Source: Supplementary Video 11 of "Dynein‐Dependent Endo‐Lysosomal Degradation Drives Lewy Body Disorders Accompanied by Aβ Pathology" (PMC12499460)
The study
The authors expose primary mouse hippocampal neurons to adult hippocampal slices, or medium from them, taken from 9-month-old wild-type or 5xFAD mice (an Alzheimer's model with abundant Aβ plaques), and study how the neurons handle α-synuclein preformed fibrils (PFFs) and organelles.

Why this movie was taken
It is one of a set of live recordings of neurons in microfluidic chambers, where neurites grow along narrow grooves. This one is the 5xFAD-slice conditioned medium condition (slice medium mixed 1:1 with fresh medium in the described set-up); a wild-type-medium counterpart exists. The label is lysotracker, a dye for acidic organelles, used here for lysosomes; the single green channel is taken to be this dye, though the colour is not stated. Companion movies show pHrodo red-labelled PFFs alone or both labels, possibly in the same field. One panel, 30 frames, a narrow horizontal strip. The direction of the cell body, frame interval and scale are not given.

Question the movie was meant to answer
How do lysotracker-labelled organelles behave over time along axons in this medium?

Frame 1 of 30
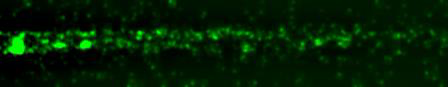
Axons of hippocampal neurons run along a microfluidic groove, carrying organelles whose acidic interiors trap lysotracker. The dye reports low pH rather than identity, so late endosomes, autophagosomes that have already acidified and mature lysosomes can all be labelled. From other work, axonal microtubules lie plus-end outward: dynein hauls maturing degradative organelles toward the soma and kinesins carry others outward (PMC8932522), while many organelles pause or sit still. This traffic lets a distant axon clear endocytosed cargo, such as α-synuclein fibrils. The experiment asks how these organelles behave once the neuron has been bathed in medium from plaque-bearing 5xFAD slices, which probably contains soluble Aβ and inflammatory factors.

At the start, the axons hold many acidic organelles, seen as closely spaced puncta in a band that is probably a bundle rather than one axon. The load is uneven: a large, intense body with a short projection toward one edge of the bundle, and two smaller bright ones, sit toward one end, while puncta grow dimmer and sparser toward the other. The large body could be a cluster of lysosomes, a swollen organelle or a varicosity packed with them; its signal is saturated, so its interior cannot be read. Faint specks outside the band look like camera noise or background dye. One frame cannot reveal motion, and without the wild-type counterpart this accumulation cannot be attributed to the 5xFAD medium.

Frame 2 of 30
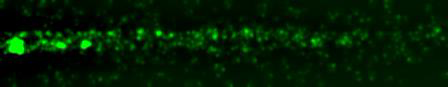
The axon's brightest acidic organelles hold their places. The large body and its two bright neighbours stay put, as do a close pair of puncta further along the bundle, so these organelles are probably paused or tethered, or too bulky or crowded to be hauled at this moment. Stalled dynein, opposing motors or anchoring to the cytoskeleton would all look the same here.

The dimmer signal between them flickers: some puncta fade, others appear, and the chain along the middle of the bundle now looks like more separate spots. The specks outside the bundle change just as completely over this step, so much of the flicker is probably imaging noise and does not show a second, mobile set of organelles. None can be followed from one frame to the next, so this step gives no direction or speed. The large body's slightly altered outline is likewise too small a change to call fusion or fission.

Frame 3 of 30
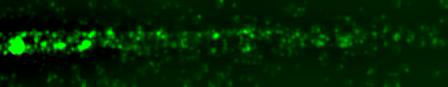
The acidic compartment beside the large body stays in place while its outline flickers. The farther of the two bright neighbours keeps its main mass in nearly the same place but shows a lobe on the side facing the large body, while a punctum just across the bundle from it becomes much brighter. A small organelle arriving alongside would explain the lobe, as would stretching or rotation of a cluster. Docking or fusion is possible, but overlap below the resolution limit looks the same, no approach was captured, and one frame of change is within the noise of this recording.

The large body and its nearer neighbour still hold position, supporting a stalled or tethered group. Mid-bundle, the close pair seen earlier is still detectable at the same sites and a compact punctum farther along sharpens, so pausing extends beyond the loaded end. No net direction can be read.

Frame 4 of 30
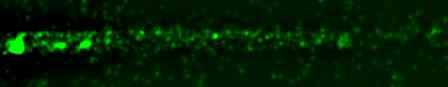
The large acidic body and its two neighbours stay put again, so this end of the bundle still behaves like a stalled or tethered store of degradative organelles. The large body's short projection toward the opposite edge of the bundle, present since the first frame, is now broadly joined to it. A small organelle pressed against the body, or a tubule drawn out of it, could give this shape; the frames show neither arrival nor separation.

The bright punctum across from the farther neighbour has dimmed, so its frame 3 brightening was transient and gives little support for docking. Just beyond it, one strong punctum is replaced by two weaker ones stacked across the bundle. That could be a split, but two organelles on neighbouring axons, or noise, are as likely.

Mid-bundle, one compact punctum holds its place, as does a looser cluster farther along, so pausing is not confined to the heavily loaded end. The dim signal around them changes too much between frames to follow, so net direction remains unknown.

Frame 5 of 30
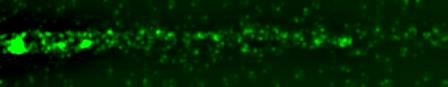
The axon's acidic organelles remain parked, and the clearest change is that the outermost of the looser clusters farther along becomes brighter and resolves into two or three puncta without shifting. Organelles may be gathering there, becoming more acidic or coming into focus; one frame cannot choose.

The large body and its farther neighbour hold position. The nearer neighbour looks more ragged, but its brightness falls only slightly, so this is too weak to show either a loss of acidity or a breaking up of the organelle.

Mid-bundle, the compact punctum stays in nearly the same place, and a short row of puncta now lies on its side toward the large body. A little farther along, spots at both edges of the bundle brighten. Both sites already held signal in earlier frames, so these are probably the same organelles showing again rather than arrivals on separate axons. Net direction is still unreadable.

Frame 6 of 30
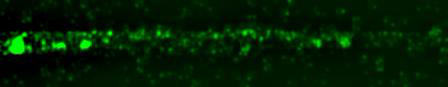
The nearer neighbour of the large body regains a compact, elongated form in the same place, so its raggedness one frame earlier was no lasting change in its acidic contents. The large body, still with its short projection, and the farther neighbour barely change. Persistence over six frames strengthens the case for a stalled or tethered group, though a tether itself cannot be seen.

Along the middle of the bundle many small puncta fade, but specks outside it fade too, so focus or image compression probably contributes and this is weak evidence that organelles departed. Against that dimming, the paired spots at the bundle's two edges remain, the inner one now a short row, and two clusters farther along keep their positions, the outermost holding its new brightness. These may be additional pause sites. No organelle makes a traceable run, so direction remains unresolved.

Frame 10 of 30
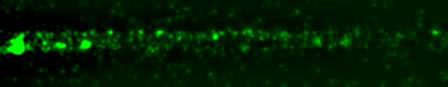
The axon's acidic organelles now show clearer long pauses: several small puncta hold their places through the whole interval, not just the heavily loaded group. One near the bundle's edge mid-way along, and another farther on that ends brighter and more compact, persist, while the dimmer signal beside them flickers without any spot advancing. Nothing here shows organelles passing those that are held, so direction is still unknown.

The large body and its two neighbours also stay put. The link between the large body and its projection thins and thickens and ends broader, but the projection neither lengthens nor leaves, so nothing is being released.

The outermost of the two clusters farther along stays bright through frame 9, then looks looser and dimmer at frame 10 without moving. A single dim frame is weak evidence that its members are dispersing. Much of the faint mid-bundle signal returned between these frames, supporting the earlier caution about reading fading as departure.

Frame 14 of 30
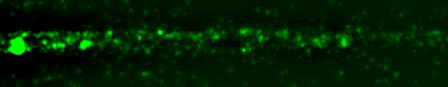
The most loaded part of the axon bundle still holds its acidic organelles in place. The large body's projection becomes faint at frame 12, and in the last two frames a small punctum sits distinctly at its tip. A separate organelle resting against the body would explain this, as would a thin tubule with a swollen end whose neck falls below detection. The punctum does not run away. The farther neighbour hardly changes, while the nearer one loosens, tightens and ends as two weak spots, which a loose cluster would do but flicker could also produce.

The outermost cluster farther along becomes compact and bright again at the same site, so its dim spells at frames 10 and 12 did not mark dispersal. The mid-bundle punctum that had brightened then dims at once, while two puncta nearer the loaded end persist. Long pausing therefore dominates what can be followed; nothing faint can be traced from frame to frame, and direction remains unreadable.

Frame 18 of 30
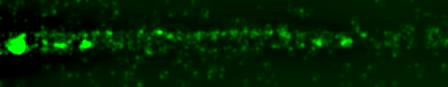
The axon's outermost acidic cluster enters a brighter state while keeping its place: after swinging between dim and bright, it strengthens through frames 15–18 and is now well above its opening level. A patch at the bundle's edge just short of the inner outer cluster brightens too. Neither site shifts, so organelles already there may be acidifying or accumulating more dye, or small ones may be joining them. Between mid-bundle and that patch, a small punctum sits slightly farther toward it at frame 18 than at frame 15. That is at most a short creep, and noise could produce it.

The large body and farther neighbour stay put, and the nearer neighbour alternates between one elongated mass and two lobes, with a small punctum recurring on its side toward the large body. The large body's projection is joined again from frame 15 on, so nothing was released.

A punctum at the bundle's edge mid-way along holds throughout. In the sparse far end, a bright punctum appears at frame 16 where a spot was also seen at frame 10, then weakens. It is more likely a fixed organelle that flickers than a passing one.

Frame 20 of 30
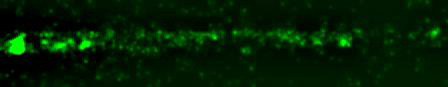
The axon's acidic organelles remain parked. The punctum that has held at the bundle's edge mid-way along weakens at frame 19 and is barely distinguishable at frame 20. A single dim frame is within the flicker seen at other fixed sites, including this one at frame 9, so it does not show that the pause ended. A brighter spot farther along the same edge at frame 20 lies where a compact punctum sat in many earlier frames, so it is probably that organelle showing again.

The nearer neighbour of the large body keeps its core but broadens, with separate puncta on both sides by frame 20, while the large body and farther neighbour hold position. Of the two outer clusters, the outermost stays at its raised brightness and the inner one dips.

In the sparse far end, a punctum is sharp at both frame 19 and frame 20, at the place where one appeared at frame 16. Its return at one spot suggests a parked organelle rather than repeated passers-by. Net direction remains unreadable.

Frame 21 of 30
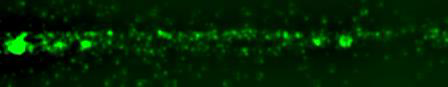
The axon's acidic organelles still occupy the same main sites. The punctum at the bundle's edge mid-way along is back at its usual brightness and in its usual place, now joined to a second spot beside it as a short elongated signal. Its near-disappearance at frame 20 was therefore not a departure, and no approach of a second organelle is visible.

The large body and farther neighbour stay put. The nearer neighbour shrinks back to a compact core as the puncta flanking it weaken, so its broadening at frame 20 was transient.

The inner of the two outer clusters brightens into a compact spot at its old site, so its weakening was not a lasting loss of organelles. The outermost looks slightly larger and reaches its brightest so far, perhaps several organelles packed together or a rising acid load. The far-end punctum dims somewhat without moving. Specks outside the bundle sharpen too, so focus or compression contributes to the small changes, and net direction stays unresolved.

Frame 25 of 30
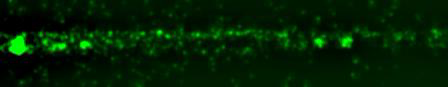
The axon's outer acidic clusters keep gaining signal without moving. Through frames 22–25 the outermost one stays at nearly twice its opening brightness, and the patch at the bundle's edge just short of the inner cluster also stays well above where it began, while most mid-bundle puncta do not brighten. Acidification, dye build-up or arrival of small organelles could all cause this local rise; a general change in exposure could not.

The large body's projection breaks up at frame 22 into a body with a small punctum at the tip. The punctum is distinct again at frame 24, then faint at frame 25. Its recurrence at one spot fits a separate organelle resting there, although a thin tubule with a swollen tip could look the same. On the outer side of the body, a bright elongated signal appears only at frame 22. It might be a passing organelle, but one frame gives no direction.

Both neighbours hold their sites. The elongated mid-bundle spot resolves into two puncta at frame 22, and both are present at frame 25, so it was probably two organelles that paused together. The inner outer cluster loosens and then compacts without leaving its site.

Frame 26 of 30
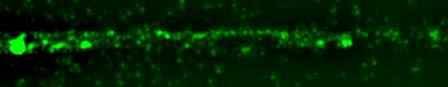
The axon's acidic organelles stay at their established sites, and the clearest change is among the small ones between pause sites. In the stretch between the inner outer cluster and the next bright spot toward the loaded end, diffuse signal gives way to several separate small puncta. They may have moved in, but so many sharpening at once within one step fits a focus or compression change at least as well, and none has a traceable path. The inner cluster becomes smaller and dimmer without shifting, within its earlier flicker, while the outermost holds.

The large body's projection is continuous again, with no separate punctum at its tip. This repeated joining and separating at one spot leaves a resting organelle and a thin tubule equally possible, and nothing has been released.

Both neighbours hold. The two puncta mid-way along the bundle's edge blend into one elongated spot again, consistent with two organelles still paused side by side rather than fused. Net direction remains unreadable.

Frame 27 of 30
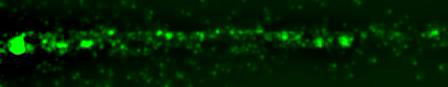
The axon's acidic organelles remain held at the same sites. The nearer neighbour of the large body looks more compact as the end facing the large body fades, leaving small, dim puncta in the gap. A similar loosening has come and gone before, so this need not mean that organelles separated. A punctum between the two stays put, so it is probably another paused organelle.

The large body, its attached projection and the farther neighbour hold. Along the bundle's edge, an elongated spot toward the loaded end resolves into two puncta, which suggests neighbouring organelles rather than one long lysosome. Farther along, a chain of fine puncta thins to a few discrete spots. That could mean departures, but no path is visible and focus or compression could contribute.

Both outer clusters keep their places, with the outermost still at its raised brightness. The patch at the edge just short of the inner cluster is the brightest it has been, so acidic signal is still building there. No net direction emerges.

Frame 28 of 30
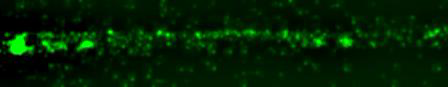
The nearer neighbour of the large body loosens again, as expected for several acidic organelles sharing a stall site rather than one lysosome. Its compact mass gives way to a dimmer stretch, with a brighter punctum on the side facing the large body. An organelle may have shifted that way within the cluster, but a punctum already lay near there, so brightening in place is equally possible. The farther neighbour keeps its core and gains a slanted tail toward the same side, resembling the lobe at frame 3, without releasing anything. The large body also holds, its outline more irregular.

Mid-way along the bundle's edge, the thinned chain fills in as a nearly continuous row of puncta, so the possible departures suggested at frame 27 now look unlikely. Of the two puncta nearer the loaded end, one persists and the other weakens. The outer clusters keep their sites, the outermost more compact. Pausing still dominates, with no traceable run.

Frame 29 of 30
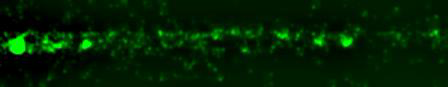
A pause site just short of the inner outer cluster may have gained an acidic organelle. Its bright spot, narrow and elongated across the bundle at frame 28, now spreads along it toward the loaded end, with brighter parts that suggest two or more organelles side by side. This site has been growing brighter since about frame 18, so slow gathering or acidification there is plausible, though the shape change in this single step could also be a neighbour coming into focus. No approach was captured, so the lopsided growth does not give a transport direction.

The nearly continuous row next to it breaks back into a few spots. Because this row has thinned and refilled before, its gaps are poor evidence of departure.

At the loaded end, the farther neighbour loses its slanted tail and becomes compact, so that extension was transient, while the nearer one regains brighter, clumped puncta. The large body keeps its projection. Both outer clusters hold, so pausing still dominates what can be followed.

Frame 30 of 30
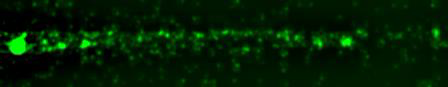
The axon's acidic organelles end the movie where they began, but not equally bright. The outermost cluster now stands at nearly twice its opening signal, the pause site just short of the inner cluster about twice, and the inner cluster and a far-end punctum are also stronger, while several mid-bundle puncta and the nearer neighbour have faded somewhat. The pause site spreads into dimmer puncta in this last step, yet remains far brighter than at the start, so its overall gain stands.

The nearer neighbour of the large body resolves into one compact punctum, lying slightly toward the farther neighbour, with smaller puncta trailing toward the large body. A loose group would look like this, but a single step cannot separate movement from fading. The large body, its projection and the farther neighbour hold.

Over thirty frames, the organelles that can be followed stay parked, and the large body releases nothing visibly. The local brightening could come from acidification, dye build-up, gathering of organelles too small to track, or local focus. Faster traffic could be missed between frames. Whether 5xFAD medium causes this pausing needs the wild-type counterpart.

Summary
Neurons clear distant axonal cargo by moving degradative organelles along microtubules, somaward by dynein and outward by kinesins (PMC8932522), with frequent pauses. Lysotracker reports their acidity, so late endosomes and lysosomes look alike. The frame interval is unknown, so times are frame numbers.

From frame 1 to 30 the acidic structures that can be followed stayed put: a large body, two neighbours near it, two outer clusters and a series of smaller puncta along the bundle. About 70% of the puncta found in frames 1–5 were still at the same places in frames 26–30, against about 16% expected by chance. The large body carried a short projection from the first frame; its tip sometimes looked like a separate punctum (frames 14, 22, 24), and nothing was visibly released. The lasting change was in brightness. The outermost cluster rose about 1.7-fold, mostly after frame 15, a patch just short of the inner cluster about doubled, and the inner cluster and a far-end punctum also brightened. The nearer neighbour and several mid-bundle puncta faded. Most frame-to-frame flicker of dim puncta is noise.

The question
The movie answers the question partly. In 5xFAD-slice medium, the acidic organelles that can be followed are parked throughout, and no organelle makes a convincing long run. A small punctum may creep toward the brightening patch around frames 15–18. Faint, fast organelles could be missed, so direction, speed and the mobile fraction remain unknown. The wild-type-medium movie is also dominated by parked organelles; there one punctum makes a short hop between frames 21 and 24. These two fields alone therefore do not show that 5xFAD medium stops transport, and the label cannot show whether the organelles degrade α-synuclein.

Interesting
The rise at the outer sites was local: the surroundings stayed constant and mid-bundle puncta did not brighten. In the companion recording of this field, the sites that gained lysotracker also hold PFFs. At the inner cluster lysotracker rose while PFF signal did not, which may mean acidification of PFF-loaded compartments, though PFF signal there is partly saturated. At the patch short of it both rose, as if organelles gathered or focus improved. Confidence is high for the brightening and low for cause. A ratiometric pH probe with LAMP1 would separate acidification from arrival.

The large body keeps its projection throughout. It could be a swollen lysosome with a tubule, or a packed axonal swelling with an organelle beside it. I am confident it persists, but not what it is. Super-resolution imaging of LAMP1 with an axon fill, or correlative electron microscopy, would distinguish them.

Mid-bundle edge puncta recur at fixed places, and one that nearly vanished at frame 20 was back at frame 21. These may be stopping places such as presynaptic boutons or microtubule ends. Confidence is high for recurrence and low for cause. Co-imaging synaptophysin or EB3 would test this.

